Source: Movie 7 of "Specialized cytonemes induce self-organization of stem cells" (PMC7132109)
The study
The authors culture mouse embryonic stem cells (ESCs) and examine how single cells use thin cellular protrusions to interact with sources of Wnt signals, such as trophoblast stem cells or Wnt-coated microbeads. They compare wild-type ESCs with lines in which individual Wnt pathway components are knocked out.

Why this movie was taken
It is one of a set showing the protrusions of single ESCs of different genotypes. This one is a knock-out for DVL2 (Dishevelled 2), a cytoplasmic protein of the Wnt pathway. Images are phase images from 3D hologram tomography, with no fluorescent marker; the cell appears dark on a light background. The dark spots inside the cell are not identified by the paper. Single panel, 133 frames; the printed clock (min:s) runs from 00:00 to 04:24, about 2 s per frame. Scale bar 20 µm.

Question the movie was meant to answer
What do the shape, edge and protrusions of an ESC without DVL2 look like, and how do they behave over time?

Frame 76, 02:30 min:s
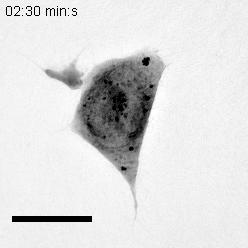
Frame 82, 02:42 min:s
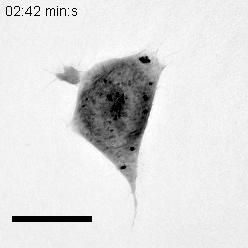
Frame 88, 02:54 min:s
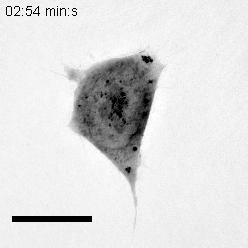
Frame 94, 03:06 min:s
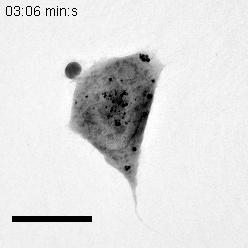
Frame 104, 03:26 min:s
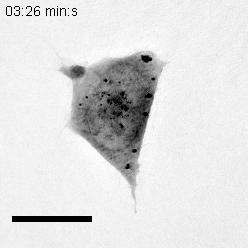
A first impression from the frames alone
The body margin bows outward while the arm drains, then turns concave after the sphere inflates next to it. Seen: this margin is straight or slightly concave while the arm is large. It becomes convex at about 02:38-03:06 as the pad empties, and is straight to concave by about 03:16-03:22, after the sphere has filled and a pale veil links it to the side corner. Inference: cytoplasm returning from the arm may raise local pressure or volume, which is then released at the weakest cortex as the probable bleb. This would couple collapse to re-protrusion hydraulically, and the notes do not link the two. Alternative: the concavity only reflects the new veil pulling a taut edge between adhesions.

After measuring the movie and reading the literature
Cell edge spreads outward as neighbouring arm shrinks
In one stem cell lacking DVL2, the edge beside a shrinking arm moved outward about 2 µm and stayed there when a bleb-like ball appeared next to it, so this single event gives no support to the idea that the ball released a pressure bulge.

This is one event in one cell. The tests that the pressure idea needs most, cell volume, flow and myosin inhibition, cannot be run on a rendered movie. The two that can be run, recoil of the edge and order of the bowing, came out against it.

The cell's upper-left arm fills, empties and is followed by a small sphere. The proposal was that the emptying arm pushed the neighbouring edge outward and that the sphere, a probable bleb, released the pressure.

The outward movement is real. The arm peaks at f68 and is smallest at f89; the edge beside it starts moving at about f73 and has gone 1-2 µm by about f93. The nucleus shifts less than 0.1 µm. Over the whole movie the arm's rate of change opposes that of the four sectors nearest it (r about -0.6, more negative than any of 109 time shifts); their levels do not pass this test. So arm and edge are linked in this cell, but the link does not say which drives which.

The description needs correcting. Most of the change is an advance of the shoulder. Bowing of the edge between arm base and corner is about 0.3 µm, threshold-dependent, begins close to the start of draining and has nearly gone before the sphere. It also occurs at f40-45 with almost no arm.

When the sphere inflates, within about 4 s, the edge does not recoil: 11.06 µm before, 11.17 µm during and after. The later concavity arises because the upper end advances from 12.9 to 15.5 µm while the middle stays. This favours the first reader's own alternative, a sheet stretched between corners.

Evidence against my reading, spreading, must be stated. The shoulder pales by 31-35%, but the top (-20%), lower left (-8%) and core pale too. Arm and shoulder areas exchange almost equally (-32 and +29 µm²), and the edge drew in while the arm filled. Passive transfer of material is therefore a serious rival. Darkness is not a mass measure here.

Replication is weak. In the β-catenin knockout 1 of 3 draining pads is clearly accompanied by edge advance, and the edge also advances in 2 of 2 fills. The other four movies opened offer no test in the sampled frames.

The paper reports protrusion counts and lengths; the passages and figures I opened show no edge kinetics or blebs. The nearest paper opened measures redistribution between retracting and blebbing regions in germ cells. What is left as new is one instance in an adherent stem cell.

I conclude: seen, a shoulder advance alongside arm retraction without recoil; untested, its cause; not supported, a pressure-release bleb.

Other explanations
1) Passive redistribution between arm and shoulder, without a pressure-triggered bleb: about 30% (raised after the shift test). FOR: rate coupling, 0 of 109 shifts as negative; antiphase in filling and draining; area match (arm -32 µm², upper-left body +29 µm²). AGAINST: shoulder darkness falls rather than rises during the drain; movie 8 mixed. 2) Hydraulic chain as proposed (drain, pressure bulge, venting bleb): about 10%. FOR: order of events and fast sphere inflation just after the advance. AGAINST: 0 of 1 recoil; short-chord bow falls before the sphere; convexity also occurs without an arm; other flanks lose 29 µm² (partly filopodia); body darkness does not rise, though darkness is not mass. 3) Imaging/segmentation artefact or movement in z: about 5% for the advance (seen by eye, a check, and at 3 thresholds). The far outline also moves inward slightly (0.4 µm at 180°) with a still nucleus, so a slight shift of the whole outline contributes.

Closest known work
Nearest: PMC6391022 (opened, passages): in zebrafish germ cells bleb inflation coincides with retraction of other parts of the cell at constant total volume. Same: retracting and expanding regions coupled by redistribution. Differs: they measured volume and flow, in migrating cells. Left as new: only one observed instance beside a retracting arm in an adherent mouse ESC. PMC3989058 (opened, passages): review; pressure drives blebs, and relaxing it in one place reduces blebs elsewhere in some cell types but not others. PMC8807836 (opened, passages): Lima1-null single mouse ESCs bleb, WT rarely. PMC7875115 (opened, passages): mouse ESCs bleb before spreading. PMC5532237 (abstract only): Dictyostelium blebs form preferentially at concave regions.

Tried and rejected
Short-chord bow at 3 thresholds and 2 chords: small, threshold-dependent. One script failed on indexing. Darkness balance: the arm lost about 5.5% of body darkness, no gain in the body (frame scatter about 1%); not decisive, because the sphere profile is flat-topped (183,183,187,185,184,172,164,134,34) and about 1% of pixels are clipped. Rate correlation at lags +/-6 on f67-90 gave no sharp lag. Circular-shift null: rates pass, levels fail. Frame drift and nuclear shift rejected as cause. Movie 8 replication mixed.

